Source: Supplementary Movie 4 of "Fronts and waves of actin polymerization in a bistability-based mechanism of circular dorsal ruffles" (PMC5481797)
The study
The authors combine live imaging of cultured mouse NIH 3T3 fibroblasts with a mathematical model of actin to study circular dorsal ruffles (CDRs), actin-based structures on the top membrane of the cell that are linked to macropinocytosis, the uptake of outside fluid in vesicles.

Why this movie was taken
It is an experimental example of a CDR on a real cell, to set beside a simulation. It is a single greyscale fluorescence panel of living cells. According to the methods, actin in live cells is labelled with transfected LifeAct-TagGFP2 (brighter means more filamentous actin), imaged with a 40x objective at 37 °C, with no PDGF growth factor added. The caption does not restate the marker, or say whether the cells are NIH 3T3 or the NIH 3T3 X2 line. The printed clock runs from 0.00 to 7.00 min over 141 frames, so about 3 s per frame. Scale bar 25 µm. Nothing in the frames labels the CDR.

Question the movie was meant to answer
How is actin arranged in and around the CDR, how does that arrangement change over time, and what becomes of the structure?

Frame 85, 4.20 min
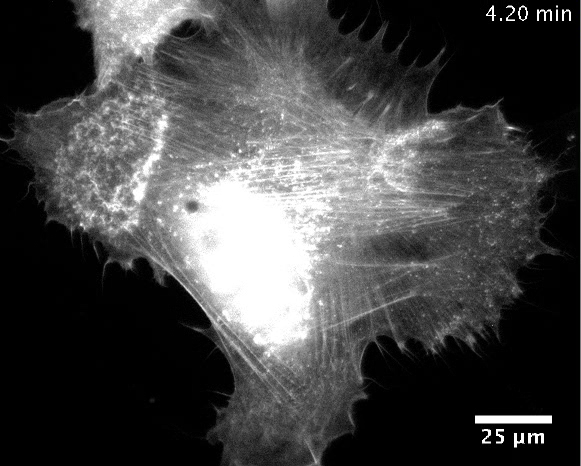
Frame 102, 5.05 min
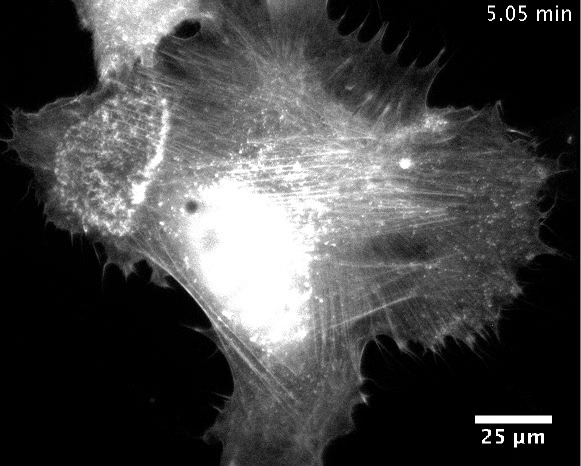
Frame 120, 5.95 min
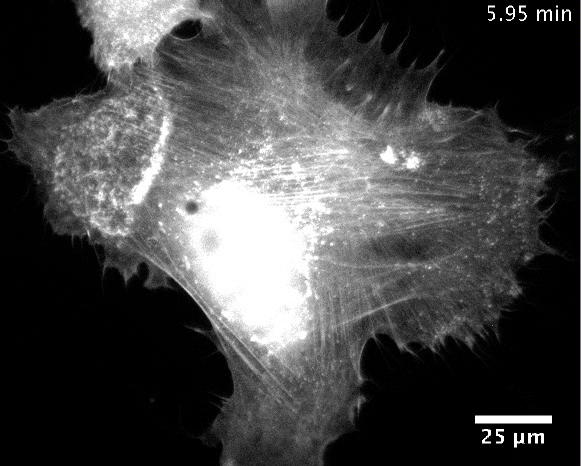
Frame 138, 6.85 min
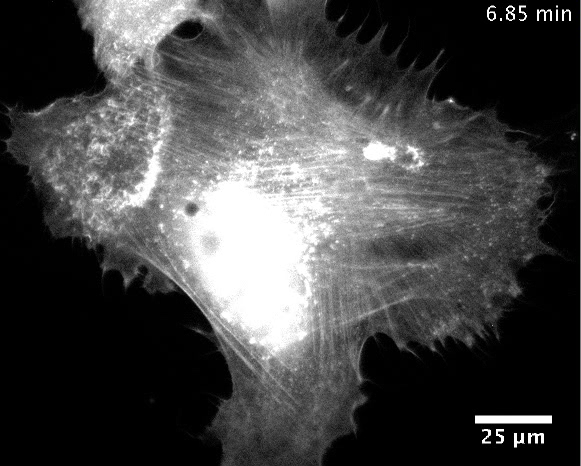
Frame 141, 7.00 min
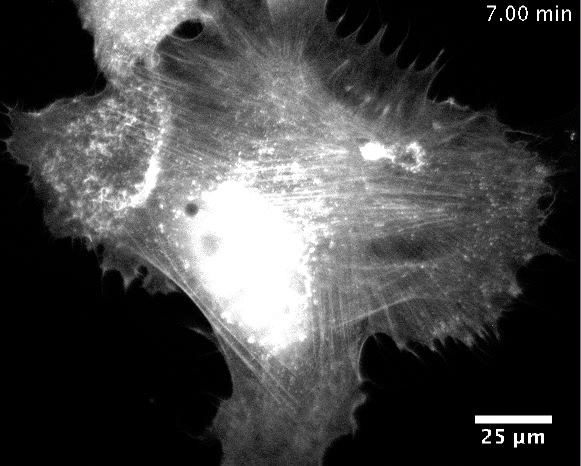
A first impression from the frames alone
A new actin focus ignites where the earlier actin band had already passed, then opens outward. Seen: the drifting band forms a C by about 4.2 min and fades from about 4.6 min. A compact focus appears at about 4.75 min on its concave side, several µm behind the apex, grows almost in place, develops a dim centre and opens into two separating lobes. Known: excitable cortex can fire again after a refractory period, and young CDRs start from points and spread [PMC4289068]. Inference: this may be re-ignition of recovered cortex in the wake of the first structure, so the earlier wave may set the place and time of the next. A closing cup that then falls apart, or a chance nucleation, could look similar.

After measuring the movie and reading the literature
New actin spot opens as old band fades
In one fibroblast, as a broad band of actin begins to fade, a new actin spot grows in place at the band's rear edge and then opens into a bright patch and a small ring, probably the start of another circular ruffle, but what triggered it cannot be told from this movie.

Circular dorsal ruffles (CDRs) are fronts of actin polymerisation on the upper surface of fibroblasts. They usually start from a point, open, reverse and close. This movie was published for the large speckled CDR on the left of the cell. On the other side, a C-shaped actin band fades and a new focus appears. There is one such event, in one cell.

The limits come first. No membrane, Rac, PIP3, dextran or z data exist, so calling the focus a CDR is inference. A test of its interior went against that reading: the ring's centre dims to 0.64 of its earlier value, but 31% of matched band cortex dims as much, and the centre ends level with cortex above and below. Whether old waves favour new foci cannot be tested with one event. Of two other live-cell movies opened, neither showed another.

What is seen is solid. Local contrast sits at 22 ± 4.7 for 84 frames, then climbs to 77 by frame 103, and drift, bleaching or repeated frames do not explain it. The focus grows in place, then opens into a small ring and, by the end, a bright patch with a second ring to its right. Its left edge moves at 0.09-0.10 µm/s at three of four thresholds, while its right edge is nearly still. The left edge is close to speeds published for young CDRs. A newly started CDR is the best reading, about 0.65. A collapsing cup remains possible (about 0.22), though no front converges on the point as it does in Movie 1.

Two details of the first reading change. Growth starts near 4.37 min rather than 4.75, when most arc segments have just passed their peak; their contrast is 76-98% of maximum then and 34-73% at frame 100. And the focus is not in cleared cortex: it sits about 2 µm inside the rear edge of the bright zone, where actin never fell back to its starting level. A rest-and-refire cycle is therefore not visible. Condensation of leftover band actin, or a chance start as the band releases a shared component, fits equally well. The mechanism is untested.

The source paper does not report the event in the passages read; Fig. 5b crops it out. The nearest paper opened, PMC4289068, already describes point initiation, re-appearance after as little as one minute, division into two arcs, and succession only after closure or decay. What remains is one example of early overlap with a decaying band.

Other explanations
1. Collapse or break-up of the old arc into a cup or macropinosome coat, about 0.22. For: it lies in the mouth of the C while the arc decays; interior not specially depleted; in Movie 1 a closed disc briefly hollows and vanishes. Against: in Movie 1 the disc came from a visibly closing front and then faded; here no front converges on the point and the object is still enlarging 2.6 min after onset.
2. Folded ruffle moving in, about 0.1. For: an earlier patch near (474,160), frames 5-28, does come from linear ruffle fragments and dissolves. Against: the late focus has no linear precursor and stays put before opening. Widefield data cannot exclude a fold rising in place.
3. Artefact (drift, focus, splice, scaling), about 0.02.
Causes within the new-CDR reading, not separable: (a) re-ignition set by the old wave; (b) condensation of persistent trailing band actin, which the absent dim gap allows; (c) chance initiation, or release of a limited component as the band decays, which the timing allows.

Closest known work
Nearest: PMC4289068 (opened; same group, CDRs on fibroblasts). Same: point initiation; re-appearance at the same position, recovery as short as one minute; division into two arc-shaped fronts; a succeeding CDR forms only if the preceding one closed or decayed. Left as new: one fluorescence example in which growth begins while the earlier structure, a broad band rather than a closed ring, is in early decay. This is largely compatible with their rule.
PMC5902610 (opened by keyword): CDRs recurring at one location in RAB35-expressing MEFs, about 20 min period. Differs: slower, overexpression.
PMC5481797 (source, opened): simulation forms new waves behind the front; this event is not reported.
PMC7616836, PMC5154761, PMC3080874: seen in search results only, not opened; leads only.

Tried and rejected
Interior depletion as proof of a CDR: withdrawn after comparison with matched cortex. "Arc still about 90% bright at 4.95 min": withdrawn, because raw brightness included background; local contrast was 34-73%. Periodic firing: three peaks at the site are not shared by neighbours 10 px away. Area-fraction chance test: 18-44% of right-hand cortex counts as crossed depending on threshold, mask includes edges and texture, so it gives no support for a wake effect. Edge slopes over frames 100-141 discarded because the segmented object switches lobe. Dark-spot detector on Movie 6 fired on many objects and was not used. Patch at frames 5-28 as a second example: rejected, it comes from ruffle fragments.

